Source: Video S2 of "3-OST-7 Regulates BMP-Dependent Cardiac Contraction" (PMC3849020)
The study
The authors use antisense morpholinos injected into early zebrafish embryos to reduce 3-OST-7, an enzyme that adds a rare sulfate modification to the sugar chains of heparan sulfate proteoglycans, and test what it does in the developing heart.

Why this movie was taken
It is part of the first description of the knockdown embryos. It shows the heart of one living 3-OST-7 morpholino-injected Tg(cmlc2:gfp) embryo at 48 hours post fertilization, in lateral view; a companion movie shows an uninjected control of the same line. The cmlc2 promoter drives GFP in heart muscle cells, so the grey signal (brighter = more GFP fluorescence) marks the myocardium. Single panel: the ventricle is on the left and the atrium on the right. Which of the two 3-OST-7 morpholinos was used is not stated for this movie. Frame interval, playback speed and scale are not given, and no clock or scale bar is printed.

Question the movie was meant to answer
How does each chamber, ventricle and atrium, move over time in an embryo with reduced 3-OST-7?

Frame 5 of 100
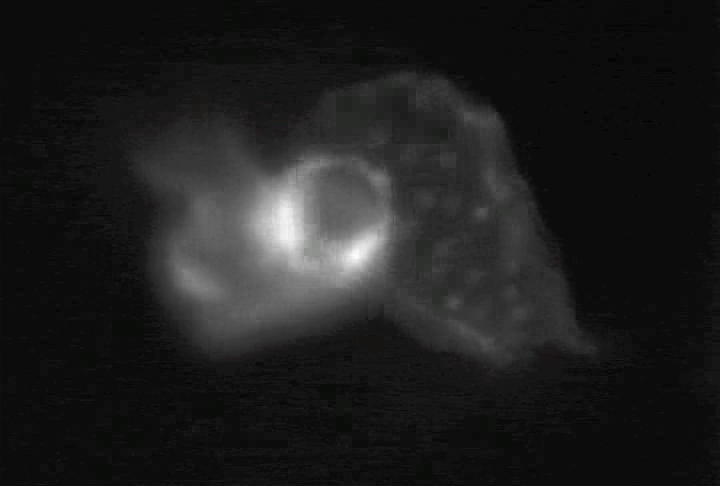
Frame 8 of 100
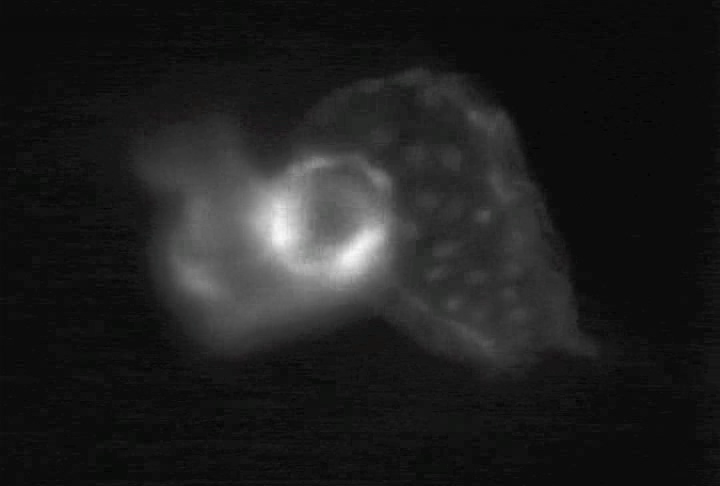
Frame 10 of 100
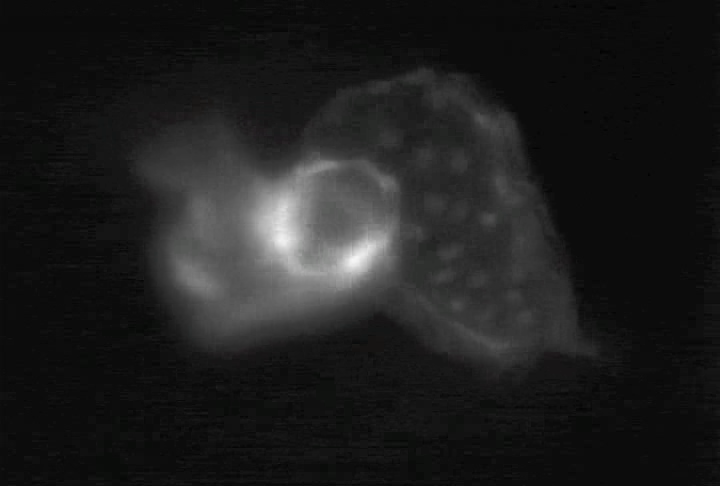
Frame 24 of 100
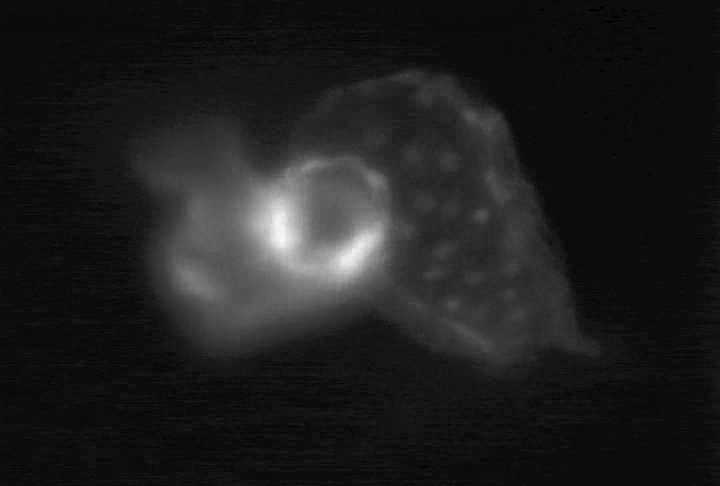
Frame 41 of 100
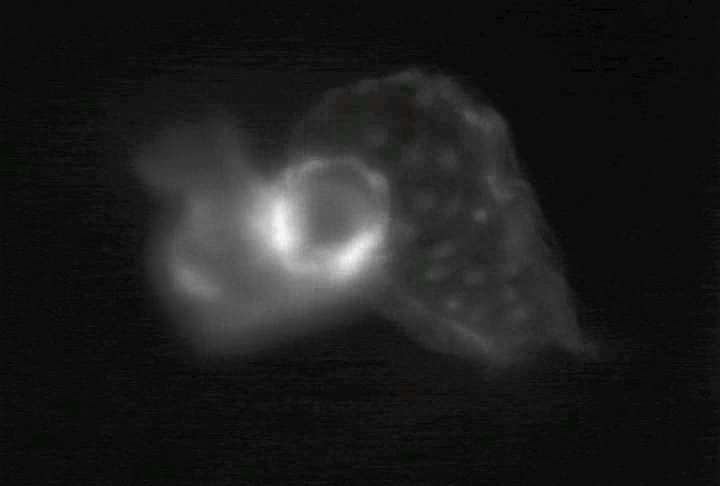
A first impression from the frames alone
The ring's lower band thickens and its lumen narrows in early to mid refilling, well after the atrial beat. Seen: the lower band is longer and broader and the lumen smaller in frames 8, 17, 34, 43, 51, 60, 68, 77, 85 and 94. The band is thin and crisp around a wider lumen in frames 10, 20, 37, 46, 54, 63, 71, 80, 88 and 97. Inference: wall thickening with lumen narrowing, delayed after the atrium, is what a weak, late contraction of canal or ventricular-base muscle would look like, and simple translation would not change both. If real, excitation reaches at least this muscle, so ventricular failure is not total conduction block at the canal entrance. Tilt or focus change is the main rival.

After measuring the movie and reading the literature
Canal ring narrows slightly after each atrial squeeze
In one zebrafish heart with an almost still ventricle, the muscle ring between the chambers widens as the atrium ejects and then narrows by about 14% on every beat, a smaller version of what one normal heart does; the movie cannot tell weak contraction from elastic recoil.

The movie cannot say why the ring narrows: that needs 3D wall strain and a heart whose atrium is stopped. What it does show is motion in one knockdown heart, compared with one control.

The atrium beats and the ventricle hardly moves. The first reader saw the bright ring between them look thicker and tighter in some frames and asked whether canal muscle contracts weakly and late.

The ring does change size. Tracing its crest and folding on the 8.645-frame beat, enclosed area falls from 9021 to 7776 px2, about 14%, with a range of 12.2-15.5% in 11 of 11 beat windows. Both diameters shrink. The lower band is wider in 10 of 10 listed thick frames than in 10 of 10 thin ones. Lumen area itself could not be traced reliably.

The two changes are not one event. The ring is smallest at phase 0.66-0.68; the band is thickest at 0.90-0.92, when the ring is reopening, and they are uncorrelated. The listed thick frames fall late in atrial filling. Thickening plus narrowing therefore does not signal contraction.

Ring size peaks with fastest atrial ejection, as a compliant canal pushed open would. But the control, with a beating ventricle, shows the same match (r = 0.88 with a boundary following the ring, though negative with a fixed one), so the match is not proof. Against pure recoil, the ring shrinks further after the atrial minimum and falls below its pre-ejection size in 10 of 10 beats, which weak squeezing or later refilling stretch could explain. Focus remains a real rival: heavy artificial blur shrinks the ring 4-12%, and my sharpness measure detects blur poorly; yet the SE and W inner edges are steeper, not softer, when the ring is small. I put recoil at 45%, squeezing 35%, optics 20%.

The control ring narrows 53%, so the event is not specific to knockdown. In a different morphant, calcium in the ring region rises after the atrium and before the ventricle.

That excitation passes the canal is already a main result of the paper, which also plots a small residual ventricular ejection and disorganised ventricular filaments. It does not describe ring motion in what I read, and classes canal muscle as noncontracting. The nearest other papers opened concern wild-type wall motion and canal flow. What is left as new is the ring's timing in a single morphant, a modest detail.

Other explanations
(1) Weak active squeeze of canal or ventricular-base muscle (about 35%). FOR: 10 of 10 beats narrow further after the atrial minimum and undershoot; similar order in control; in morphant S8 the ring region's calcium colour rises just after the atrium and before the ventricle; Fig 3L has a small non-zero ventricular ejection area. AGAINST: share of narrowing after atrial end is only 15-85%; S8 is another embryo with clipped colours and fixed regions; Fig S2 shows disorganised myosin and actin in morphant ventricles; wall thickening is out of step with narrowing.
(2) Focus, tilt or oblique section of a moving funnel (about 20%). FOR: single widefield plane; artificial blur of 4-6 px shrinks the measured ring by 4-12% depending on frame; real edge steepness varies by up to 20-37% over the beat; the lower band brightens as it thickens. My blur detector is weak: blur to 6 px changed W-edge steepness only 4.6 to 4.4 in frame 3. AGAINST: blur lowers inner-edge steepness, whereas at the small-ring phases SE and W inner edges are steeper than at the large-ring phases; both axes shrink, unlike simple tilt.
(3) Translation or tracking error: shifts (-8,3) and (5,5) left area unchanged, but (8,-4) made the tracker jump to 5804 px2; no such jump in the real trace.

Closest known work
Nearest: PMC3849020 (source; opened): same kind of embryo, conduction through the canal and small residual ventricular ejection shown. Left as new: only the timing and size of the ring's cycle in one morphant against one control.
PMC3751826 (opened, passages): wall motion and flow at the AV canal in wild-type zebrafish; no silent ventricle and no ring-area trace in what I read.
PMC5769631 (opened, passages): flow reversal in the canal at 36-48 hpf and endocardial cell convergence; not ring contraction.
Listed, not opened: PMC8558220, PMC8794269. Eight searches (titles and abstracts of open papers only) returned no ring trace in a silent ventricle.

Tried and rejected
Inner-edge lumen traces: noisy or failed. First control tracking locked on the wrong structure, redone with seeds per phase and checked by eye. NE wall profile invalid. Edge steepness as a blur detector: weak, so my earlier statement that such blur would be obvious is withdrawn. Match to ejection rate as proof of passive recoil: withdrawn, control shows it too. Thickening as proof of contraction: rejected, out of step with narrowing. Tilt as sole cause: unlikely, both axes shrink. One script failed on syntax.

